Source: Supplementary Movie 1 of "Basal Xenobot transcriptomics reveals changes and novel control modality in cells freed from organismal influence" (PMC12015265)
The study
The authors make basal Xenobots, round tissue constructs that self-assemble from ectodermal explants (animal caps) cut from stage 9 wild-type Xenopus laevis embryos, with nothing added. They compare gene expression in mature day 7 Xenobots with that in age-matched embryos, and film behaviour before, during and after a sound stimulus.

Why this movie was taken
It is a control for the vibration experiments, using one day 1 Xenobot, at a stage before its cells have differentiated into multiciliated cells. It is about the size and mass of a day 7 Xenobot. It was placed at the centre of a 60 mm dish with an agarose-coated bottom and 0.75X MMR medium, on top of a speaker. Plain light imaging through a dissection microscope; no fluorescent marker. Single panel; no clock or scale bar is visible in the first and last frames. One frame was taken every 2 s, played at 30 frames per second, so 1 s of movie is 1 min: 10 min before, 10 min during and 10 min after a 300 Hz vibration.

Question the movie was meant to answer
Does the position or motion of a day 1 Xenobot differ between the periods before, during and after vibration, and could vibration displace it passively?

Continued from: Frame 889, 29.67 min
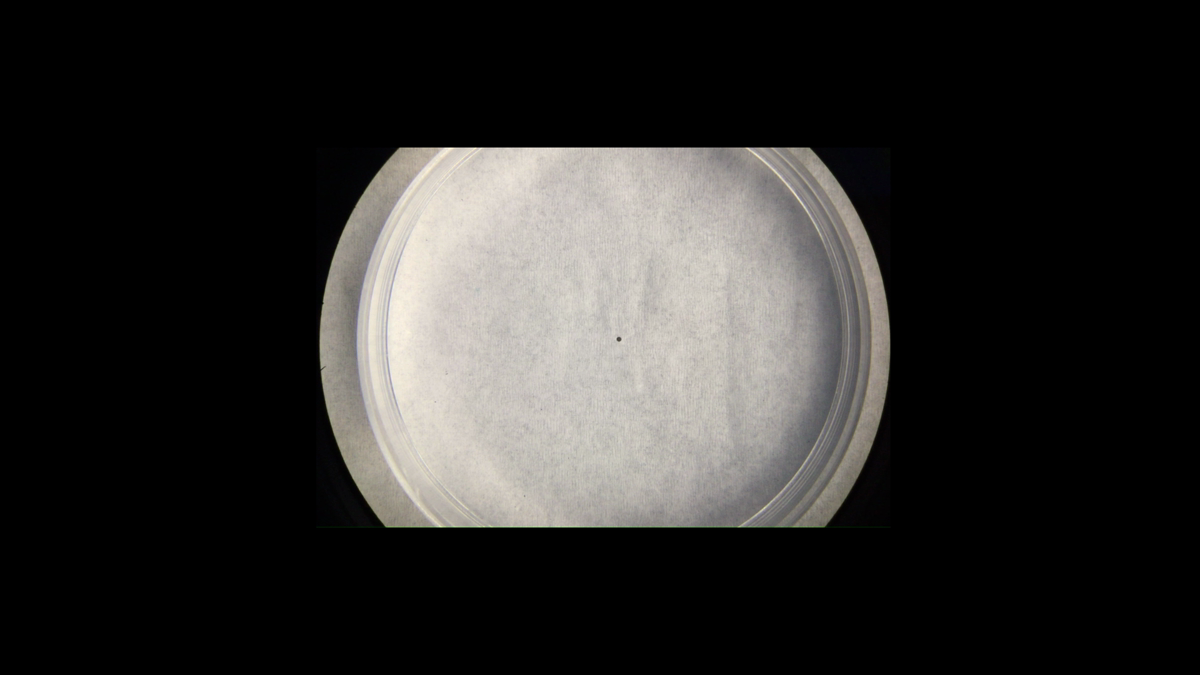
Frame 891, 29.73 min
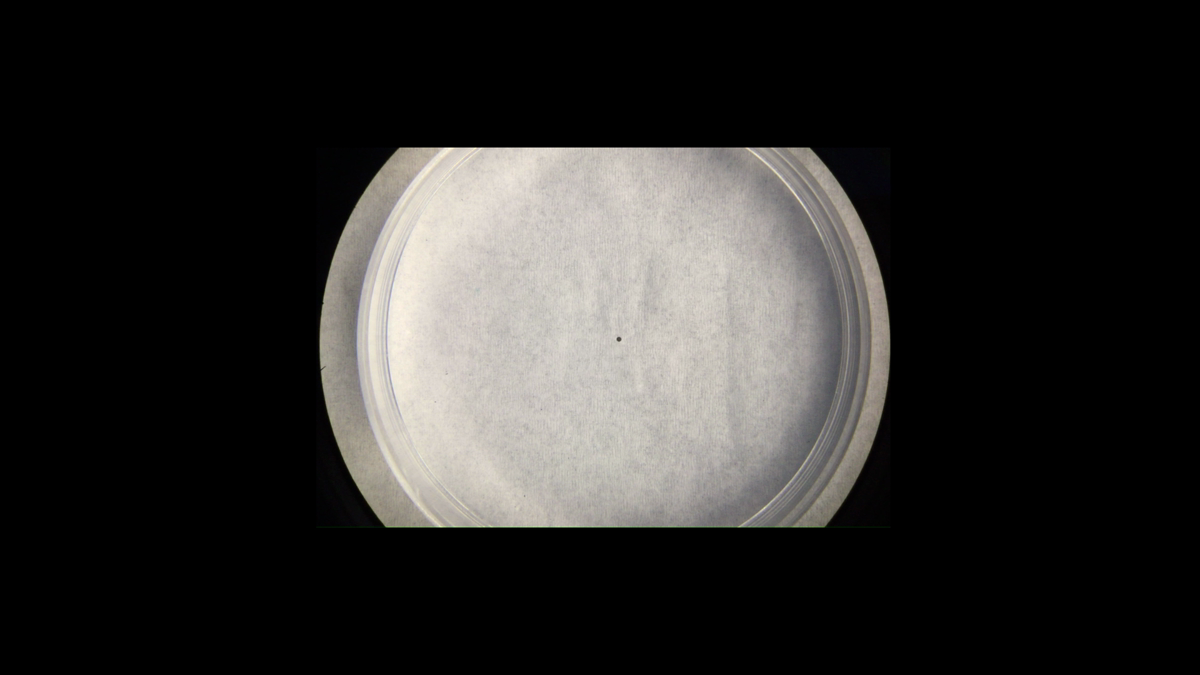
The Xenobot did not visibly change over these 4 s: the ectodermal ball keeps its place and compact outline close to the end of the after-period. The day 7 Xenobot of the same study, at about 25 micrometres per second after vibration, would have moved about 0.1 mm, whereas this ball stays within about 15 micrometres. The tissue therefore shows no late swimming nearly ten minutes after the 300 Hz stimulus. Slower motion or turning in place would still be missed.

The interval is too short to tighten the drift limits already set. It only agrees with tissue that has no working ciliary drive and is probably held on the agarose by its weight.

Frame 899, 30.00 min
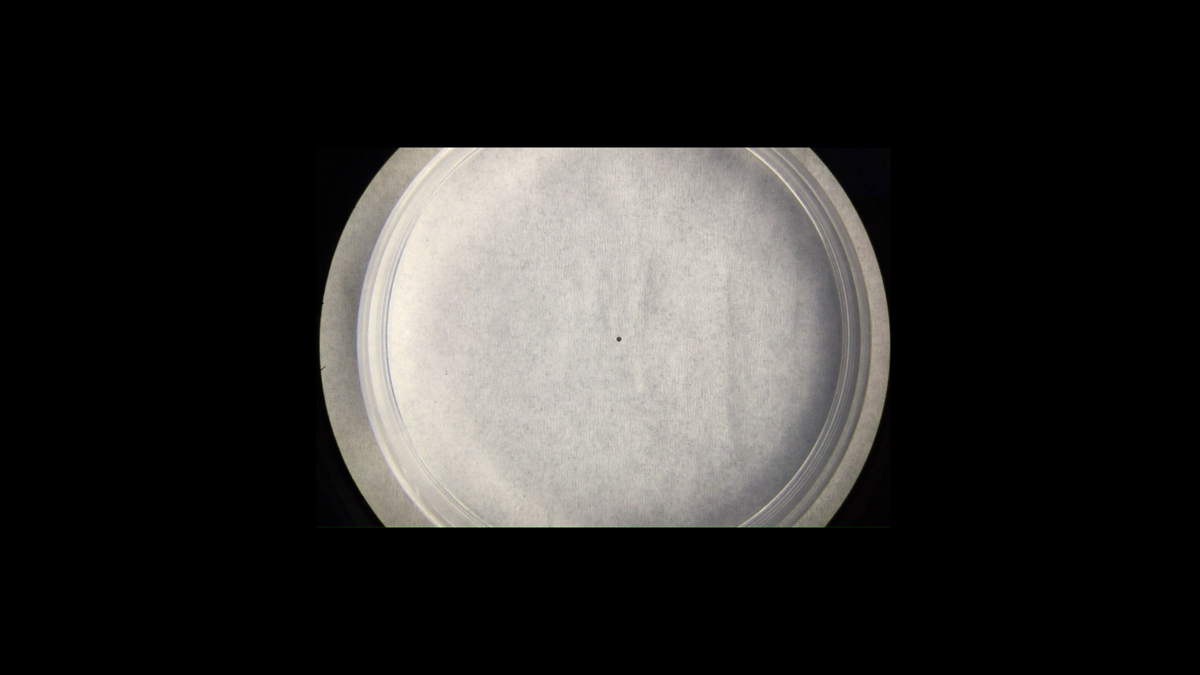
The Xenobot ends the recording at rest, with the ectodermal ball at its place and keeping its compact outline over these last 16 s. The ciliated day 7 Xenobot of the same study, at about 25 micrometres per second after vibration, would have moved about 0.4 mm, most of a body length.

The movie's answer is therefore negative for this one construct. The ball lies within a few micrometres of where it rested just before the 300 Hz vibration, and shaking or induced flow did not carry it. The only net shift was a creep of about 23 micrometres before the stimulus, and the only visible effect of the vibration was a blur of the ball and its surroundings that came and went with the speaker. This fits tissue whose cells have not yet built motile cilia, probably resting on the agarose under its own weight. Spinning in place, small shape changes and responses inside the cells would all have gone unseen, so the result concerns travel and does not show whether the cells sensed the vibration.

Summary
A day 1 Xenobot is a cohesive ball of embryonic ectoderm. Animal cap cells from a stage 9 embryo heal and round up, probably through cadherin adhesion. At this age, according to the background, they have not differentiated into multiciliated cells, whose beating cilia propel mature Xenobots. The tissue therefore has no expected engine for swimming, and probably rests on the agarose under its yolk-laden weight.

The ball, about 0.55 mm across, did not swim in 30 min. In the quiet baseline it crept by about 23 micrometres, under 3 micrometres per minute, and came to rest before the stimulus. When the 300 Hz vibration began (10.02 min), its outline smeared on one side and fine detail in the dish softened; both lasted throughout the stimulus, and the smear vanished at switch-off (20.04 min). This blur shows that the vibration reached the dish and medium, probably mainly through surface ripples that bend light, perhaps with some shaking of the tissue. The ball's place did not change lastingly during vibration or afterwards, up to 30.00 min. Its width was the same before and after, with no visible shedding.

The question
The Xenobot does not travel in any period, and vibration did not displace it: its position just before and after the stimulus agrees to within a few micrometres. The slow baseline creep preceded the sound and did not resume. By comparison, the day 7 Xenobot in the same study swims at about 20 micrometres per second before vibration, 34 during and 25 after. For this construct and stimulus setting, the movie answers clearly for travel.

It answers only partly whether vibration could displace Xenobots in general. One construct was tested, the amplitude reaching it is not shown, and a ciliated Xenobot may touch the agarose differently. Oscillation within each cycle shows at most as blur, and spinning in place would be missed.

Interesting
1. The tissue resists passive transport even though the vibration visibly reaches its surroundings. Weight and contact with the agarose probably hold it, but weak sticking or very slow flow could explain the same result (moderate confidence). The early creep suggests that it was not rigidly fixed, although a slight roll could look the same. Tracer beads, a calibrated flow or a gentle nudge, and killed or deciliated day 7 Xenobots would separate these causes.

2. The ball stays cohesive through about 180,000 cycles and regains its outline at once. This suggests that its cell junctions tolerate this stimulus (moderate confidence for survival of the whole, low for its cells). High-magnification imaging with membrane and cell-death markers, with unshaken controls, would test it.

3. The lack of travel leaves open whether undifferentiated cells sense vibration. They could respond through mechanosensitive channels or actomyosin while lacking cilia to turn that response into swimming (speculative; the movie offers no direct evidence). Calcium imaging during vibration, with channel blockers, and retesting the same constructs daily as cilia form would test it.

